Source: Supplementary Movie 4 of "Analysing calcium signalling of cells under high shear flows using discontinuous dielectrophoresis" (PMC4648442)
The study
The authors use dielectrophoresis (DEP), the pull of a non-uniform electric field on cells, to place suspended cells on the floor of a microfluidic channel (500 × 80 µm), then expose them to flow. They vary how long the field is on and which buffer surrounds the cells.

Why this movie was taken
Most tests used HEK-293 cells; this one uses Saccharomyces cerevisiae yeast. The title card reads "Discontinuous DEP-LEC-HEPES (yeast cells)". In this protocol, cells in low electrical conductivity (LEC) buffer are collected with the field on for about 120 s (5 V pk-pk, 10 MHz for HEK-293), the field is switched off, HEPES buffer replaces LEC, and flow is raised in steps (10 to 100 µl/min for yeast measurements). Single-panel greyscale transmitted-light view, no fluorescent marker. The dark horizontal bars are interdigitated microelectrodes on glass, with nominal width and gap of 40 µm. Flow rate is printed on the frames. Scale bar 40 µm. No clock is visible in the frames supplied; playback speed and flow direction are not stated for this movie.

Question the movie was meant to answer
What happens to the yeast cells on the substrate at different flow rates under this protocol?

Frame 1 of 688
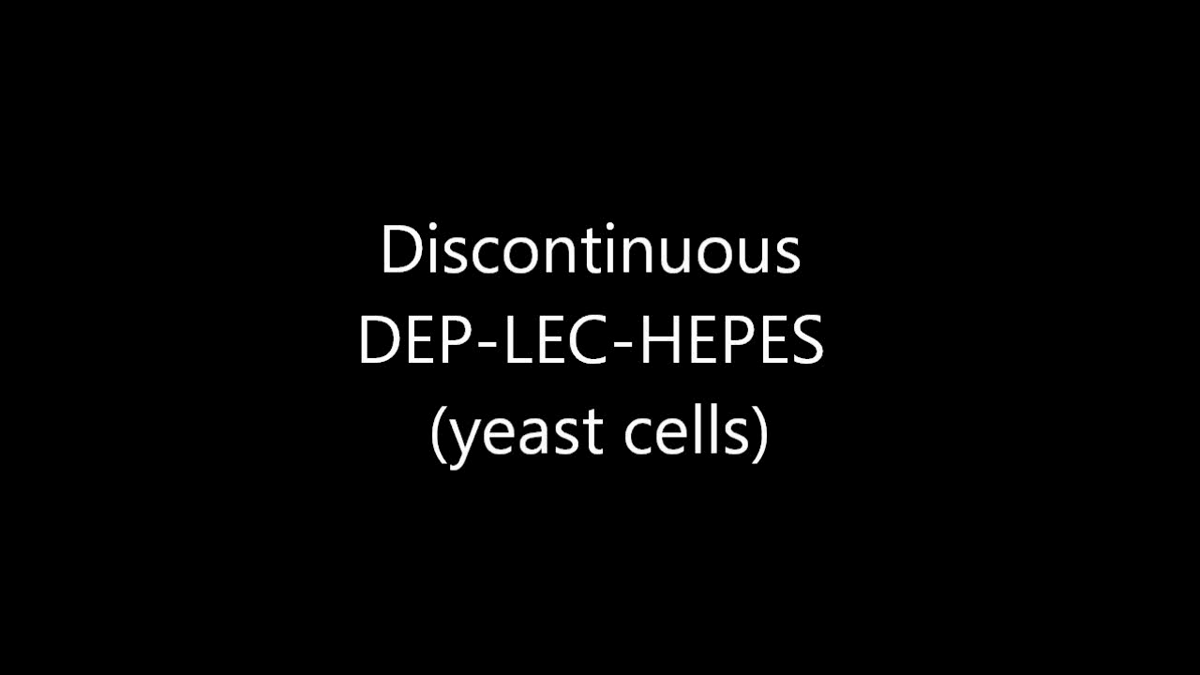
The system is a population of *Saccharomyces cerevisiae*, budding yeast a few micrometres across, about to be tested for whether they hold to a microchannel floor once nothing electrical pins them. Each cell has a conductive cytoplasm inside an insulating plasma membrane, encased in a stiff wall of glucan, chitin and outer mannoproteins. In low-conductivity buffer at megahertz frequencies, the field reaches the cytoplasm of an intact yeast cell, which polarises more than the medium and is drawn toward strong field, typically at electrode edges.

With the field off, that pull vanishes at once. Yeast lack the integrins and spreading machinery of animal cells such as HEK-293, so retention should depend on the wall's contact with glass, metal and neighbouring cells. The saltier HEPES probably screens charge repulsion and could help that contact. Flow opposes it: for this channel I estimate a wall shear stress of roughly 0.3 Pa at 10 µl/min and 3 Pa at 100 µl/min. The stiff wall should keep cells round, so failure would appear as rolling, sliding or detachment.

This frame is only the title card, naming discontinuous DEP, the LEC-to-HEPES switch and yeast. It shows no cells, so their starting arrangement and attachment remain unknown.

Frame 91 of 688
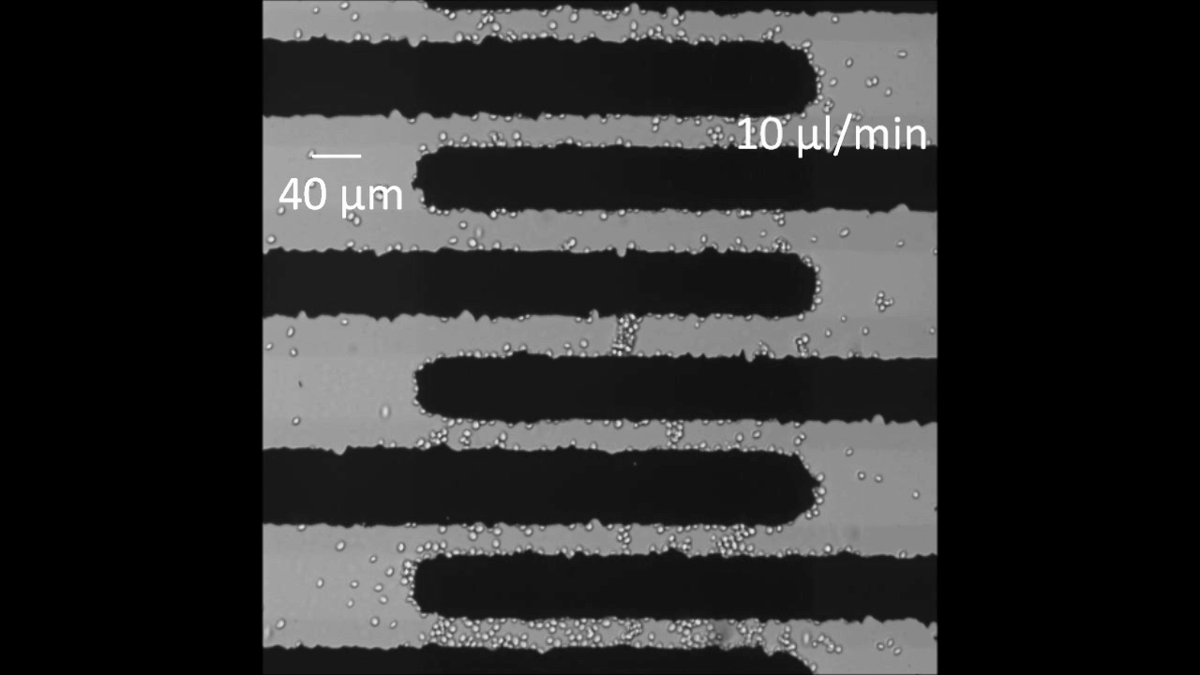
The yeast now sit where dielectrophoresis would have drawn them, and most appear lodged there at the first flow step, 10 µl/min. Cells line the electrode edges where opposing fingers overlap and ring the finger tips, where field gradients are steepest, while solitary cells are scattered over the bare glass beyond. This fits the positive dielectrophoresis expected of intact cells. Some form clusters or a column spanning the gap, as polarised neighbours do when their dipoles attract; one gap is especially crowded.

If the field is off, as the protocol states, wall contact with glass, metal and neighbouring cells must be holding them. I estimate tens of piconewtons of drag per cell at this flow. A few blurred, elongated cells, stretched across the gaps, are probably travelling in the stream, since a walled yeast should barely deform. With only one view of the cells so far, retention cannot yet be measured, and cells over the opaque metal are hidden.

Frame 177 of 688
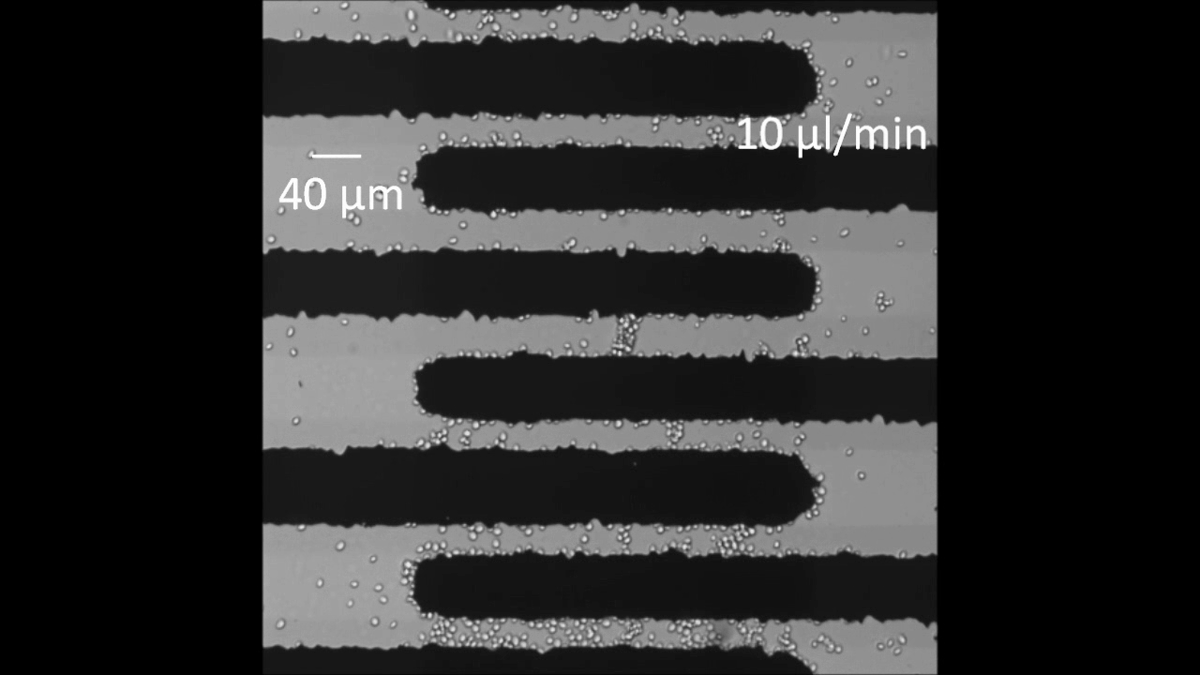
Most of the yeast hold fast at 10 µl/min. The rows along the electrode edges, the caps around the finger tips, the column bridging one gap, the crowded gap and a small cluster on bare glass keep essentially the same cells in the same places. Adhesion of their walls to glass, metal and each other therefore probably exceeds the drag at this step, even for solitary cells with no neighbours to shelter them.

A second, mobile population passes over them. Blurred or elongated cells, and some sharp ones near the floor, appear in the gaps and are gone shortly after, as with two of three cells on the glass beyond one finger tip. These were probably in transit, though a weakly held cell letting go would look the same. Their elongation across the fingers suggests the flow runs that way. Passing cells do not noticeably build up at the edges, which fits a field that is off, although the saltier HEPES would also weaken capture.

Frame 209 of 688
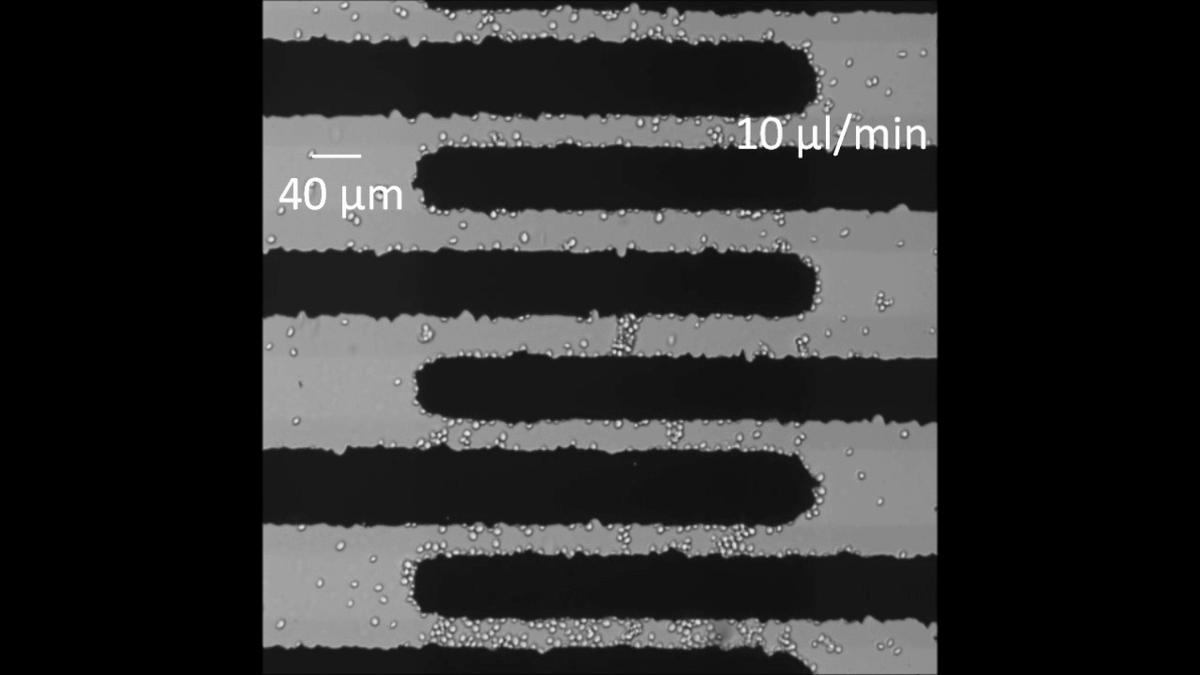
At constant 10 µl/min, the anchored yeast keep their hold while the mobile population travels past them. The edge rows, tip caps, bridging column and crowded gap show no losses, so wall adhesion is withstanding sustained drag here.

The travellers now give the flow direction: nearly all move across the fingers, away from the crowded gap. A pair outside one fingertip advances as a unit and leaves, probably a mother with an undivided bud or two stuck cells. A single cell outside another tip advances steadily, about 4 µm per frame, while others cover several times that. The slow, sharply focused cells are probably rolling or sliding at the floor, where the no-slip wall makes fluid slowest; their even progress, without pauses, argues against repeated catching and release.

A clump of a few cells emerges from over the metal beside a fingertip, turns as it goes and enters the gap between two fingers, still moving. It stays together, held by wall-to-wall contact or undivided buds, so cohesion between these cells exceeds the shear pulling them apart. It is passing rather than lodged, and the capping cells it brushed past stay put.

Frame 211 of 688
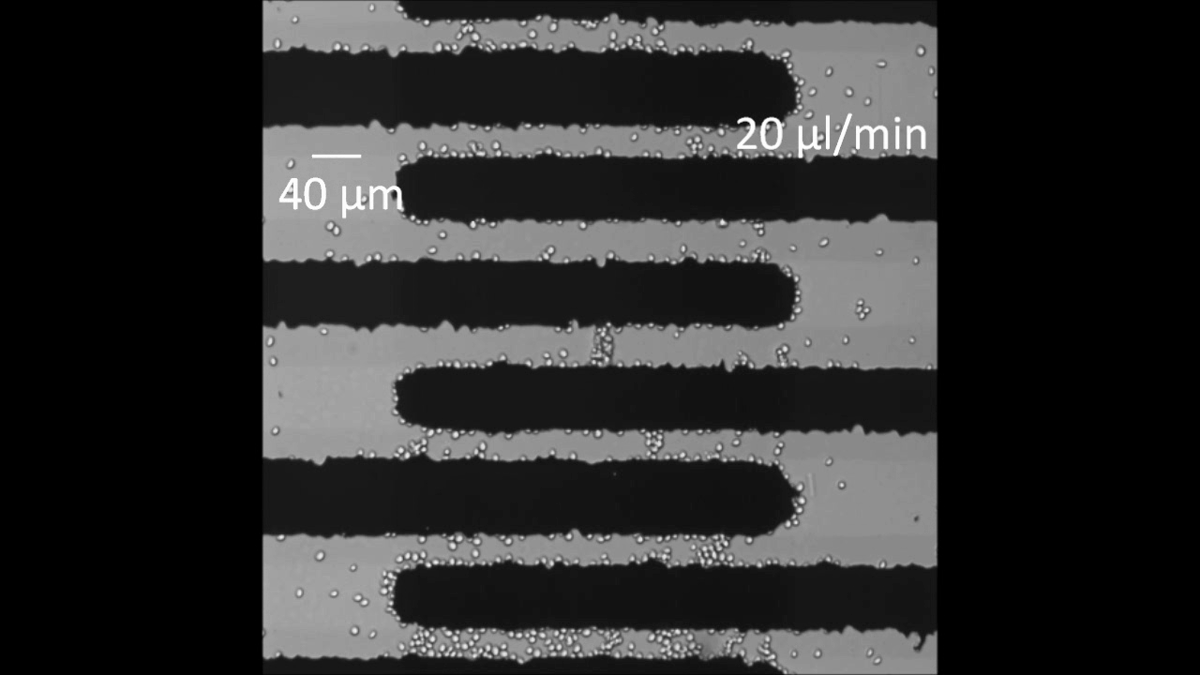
The change to 20 µl/min, where I estimate stress and drag both double to a wall shear near 0.6 Pa, strips off a minority of residents. Most of the several hundred visible yeast hold, including the edge rows, tip caps, crowded gap and most of the bridging column, but between fifteen and twenty that had held throughout 10 µl/min are gone. The view shifted as a whole, so an edit hides the time in which they left.

The losses fall on weakly supported cells: three from one mid-gap group, about two from another, the outer members of several edge groups, a small cell hanging on the four-cell cluster and part of a string on open glass. A few solitary cells went too, so grip also varies among cells touching only glass.

Some residents moved without leaving. One cell on open glass shifted about 6 µm downstream against its neighbour, and a few mid-gap cells pivoted in place, which suggests contacts that can turn or slip and then hold again.

The clump passing between two fingers has gone. Outside one fingertip, a long faint streak across the fingers is probably a yeast carried in faster fluid above the floor.

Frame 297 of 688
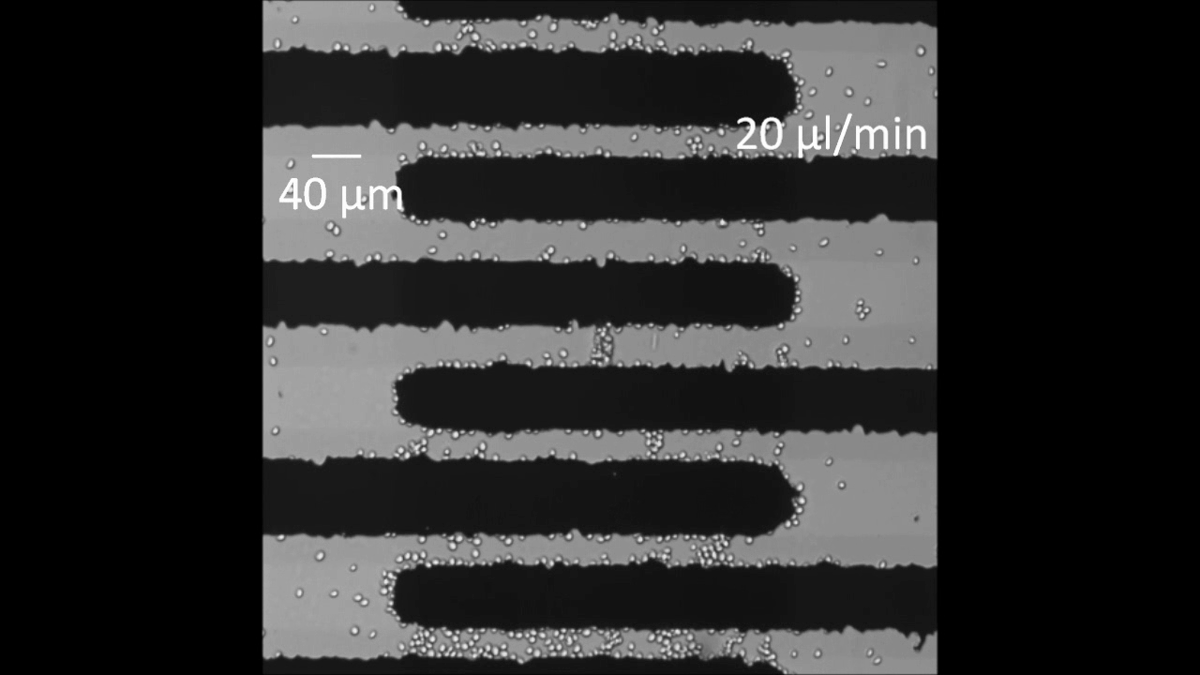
Yeast adhesion holds with no visible loss through this stretch of 20 µl/min. The edge rows, tip caps, bridging column, crowded gap, four-cell cluster and solitary cells on bare glass all keep their places, without sliding, rolling or rearranging. Wall contacts therefore seem to resist the drag without creeping. Cells touching only glass hold as well as those in groups, so shelter from neighbours is not required at this stress. The losses at the flow change did not continue. Those cells had sat still through 10 µl/min, so they were true residents that let go around the change; gradual shedding now looks less likely.

The only motion is brief, faint streaks across the gaps, including one beside the bridging column now. These are probably suspended yeast blurred during exposure, aligned with the inferred flow axis. No slow, sharp travellers appear near the floor as they did at 10 µl/min, perhaps because faster flow has cleared loosely held cells. None of the passing cells visibly lodges, so the attached population is neither shrinking nor being replenished.

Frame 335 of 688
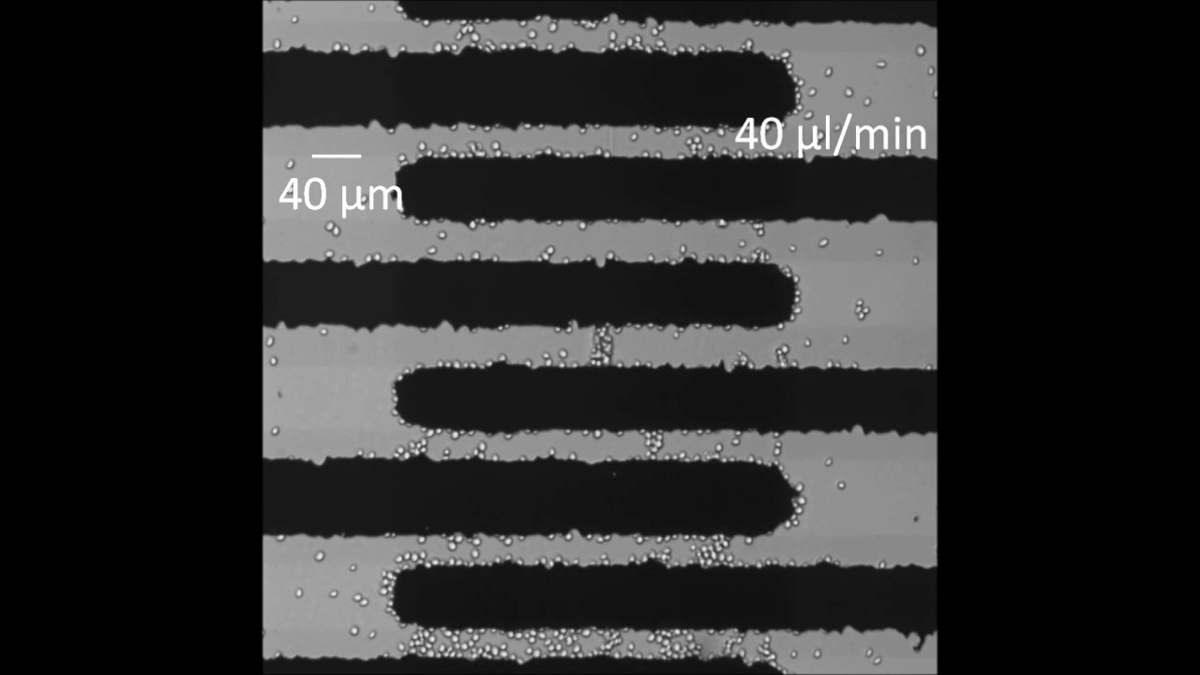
Yeast adhesion withstands the remainder of 20 µl/min without change; then a few more residents are missing as the 40 µl/min step begins, where I estimate wall shear near 1.2 Pa and drag of a few hundred piconewtons per cell. The edge rows, crowded gap, four-cell cluster and most of the bridging column keep their places.

The losses are of different kinds: a solitary cell on bare glass beyond a fingertip next to the bridging column, one cell from a fingertip cap, and one lying over a small clump at a finger edge, which had joined only after the 10 µl/min stage. Grip therefore varies from cell to cell, perhaps with contact area or wall chemistry, and a cell perched on others is again among the losers.

One mid-gap pair also swings: its downstream cell, set obliquely at 20 µl/min, now points along the flow while its partner stays fixed. It is probably anchored only through that partner, perhaps as an undivided bud, so it yields like a weathervane. All these changes coincide with the new flow label and a very small shift of the view, so an edit probably hides them.

Suspended yeast still streak across the fingers without lodging. The step has only just begun, so this tests prompt failure, not slow loosening.

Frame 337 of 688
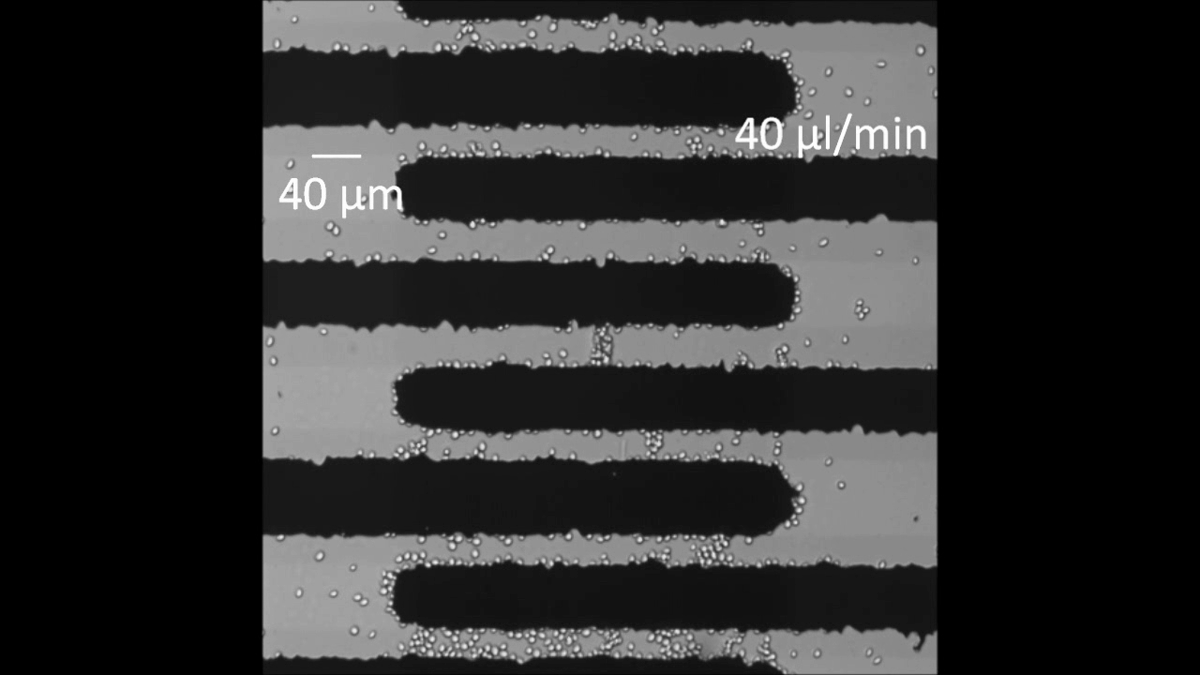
The attached yeast do not visibly respond over these two frames. Beside the finger edges, in the bridging column and in the small mid-gap clusters, the same cells keep the same places, so wall adhesion still balances the drag just after the step to 40 µl/min. So short an interval says nothing about slow loosening of those contacts.

One suspended yeast probably crosses the gap upstream or downstream of the bridging column, drawn out into a faint, straight streak between two fingers. For this channel I estimate a mean speed near 17 mm/s, so a cell in mid-stream would cross the whole view in a few hundredths of a second; the streak is therefore exposure blur, not stretching of the walled cell. The attached cells beside its path are all still there, so it more likely came from elsewhere in the channel than from a local detachment. It does not lodge.

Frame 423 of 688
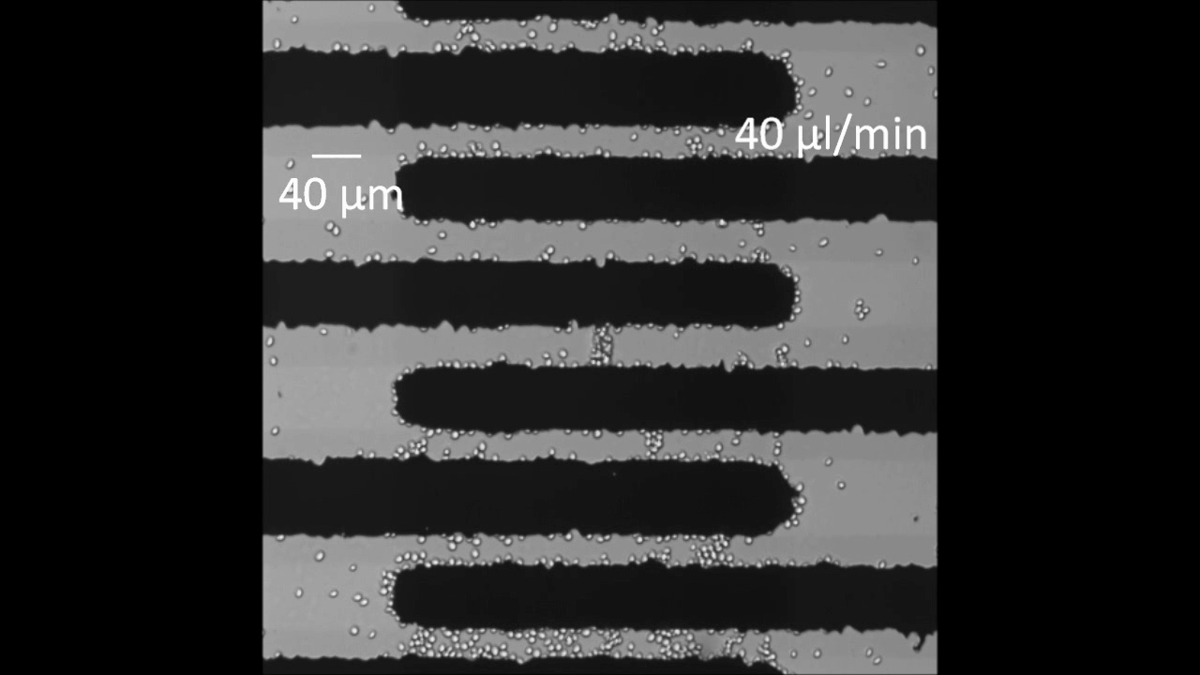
The attached yeast keep their grip through this sustained stretch of 40 µl/min. The edge rows, tip caps, bridging column, crowded gap, mid-gap groups and solitary cells on bare glass hold the same places, with no creeping, rolling or loss I can see. This is the slow-loosening test the previous frames could not give. Under constant load, weak bonds often break with a delay, so the lack of gradual shedding suggests most wall contacts sit well below their failure force, although the real duration is unknown.

Cells on opposite edges of the same finger hold equally well. A metal step could brace only those pushed against it, so adhesion is the likelier anchor, as it must be for cells on open glass.

The streak beside the bridging column has gone without leaving a lodged cell. Suspended yeast still cross at intervals as faint streaks along the flow axis, one on open glass stretched to more than 40 µm, and none lodges. They leave far fewer traces than at 20 µl/min, either because fewer cells are in suspension or because greater speed blurs them below visibility.

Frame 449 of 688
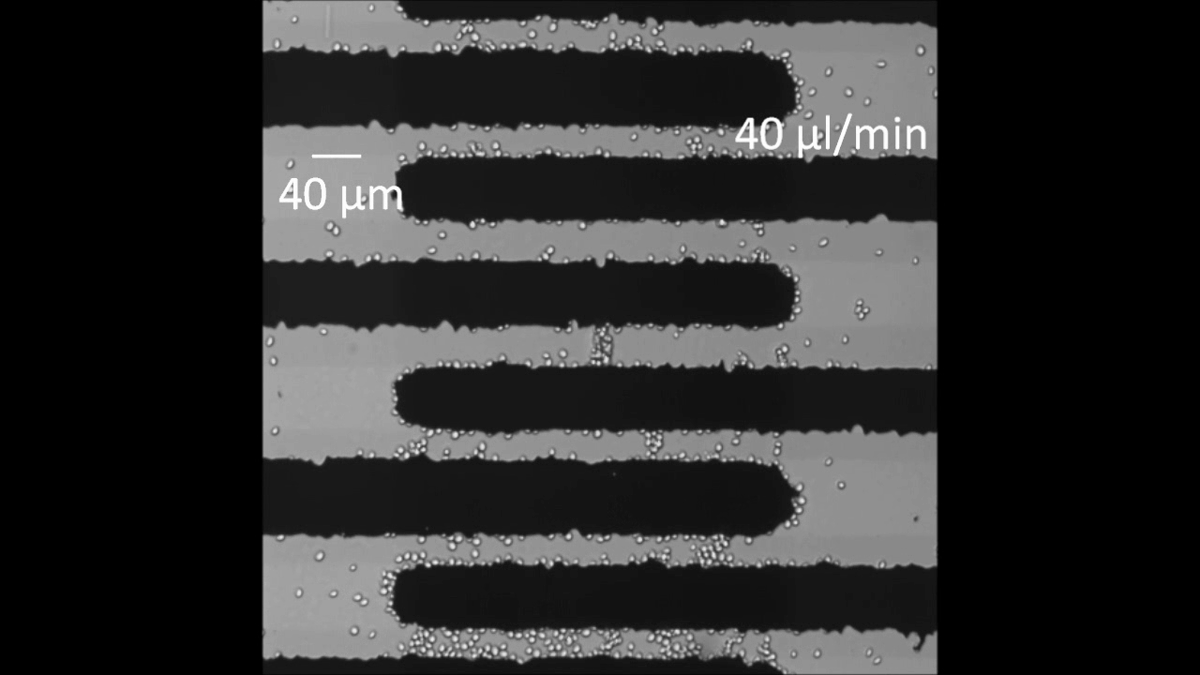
The attached yeast are unchanged at 40 µl/min. Edge rows, tip caps, bridging column, crowded gap and solitary cells on bare glass all keep their places, so wall adhesion still balances the drag, which further weakens the idea of slow loosening under constant load.

Suspended yeast are still being carried over them. Faint streaks across the fingers appear briefly at several places, most recently on the open glass beyond one fingertip, and leave no lodged cell behind. That last streak, clear of the metal, is roughly 30 µm long, several cell lengths, so it probably records a cell moving quickly above the floor during one exposure. No attached cell is missing where the streaks appear, which favours cells arriving from upstream over local detachment. Their failure to lodge probably reflects too little contact time with the floor, whereas the anchored cells had been held against it by the field.

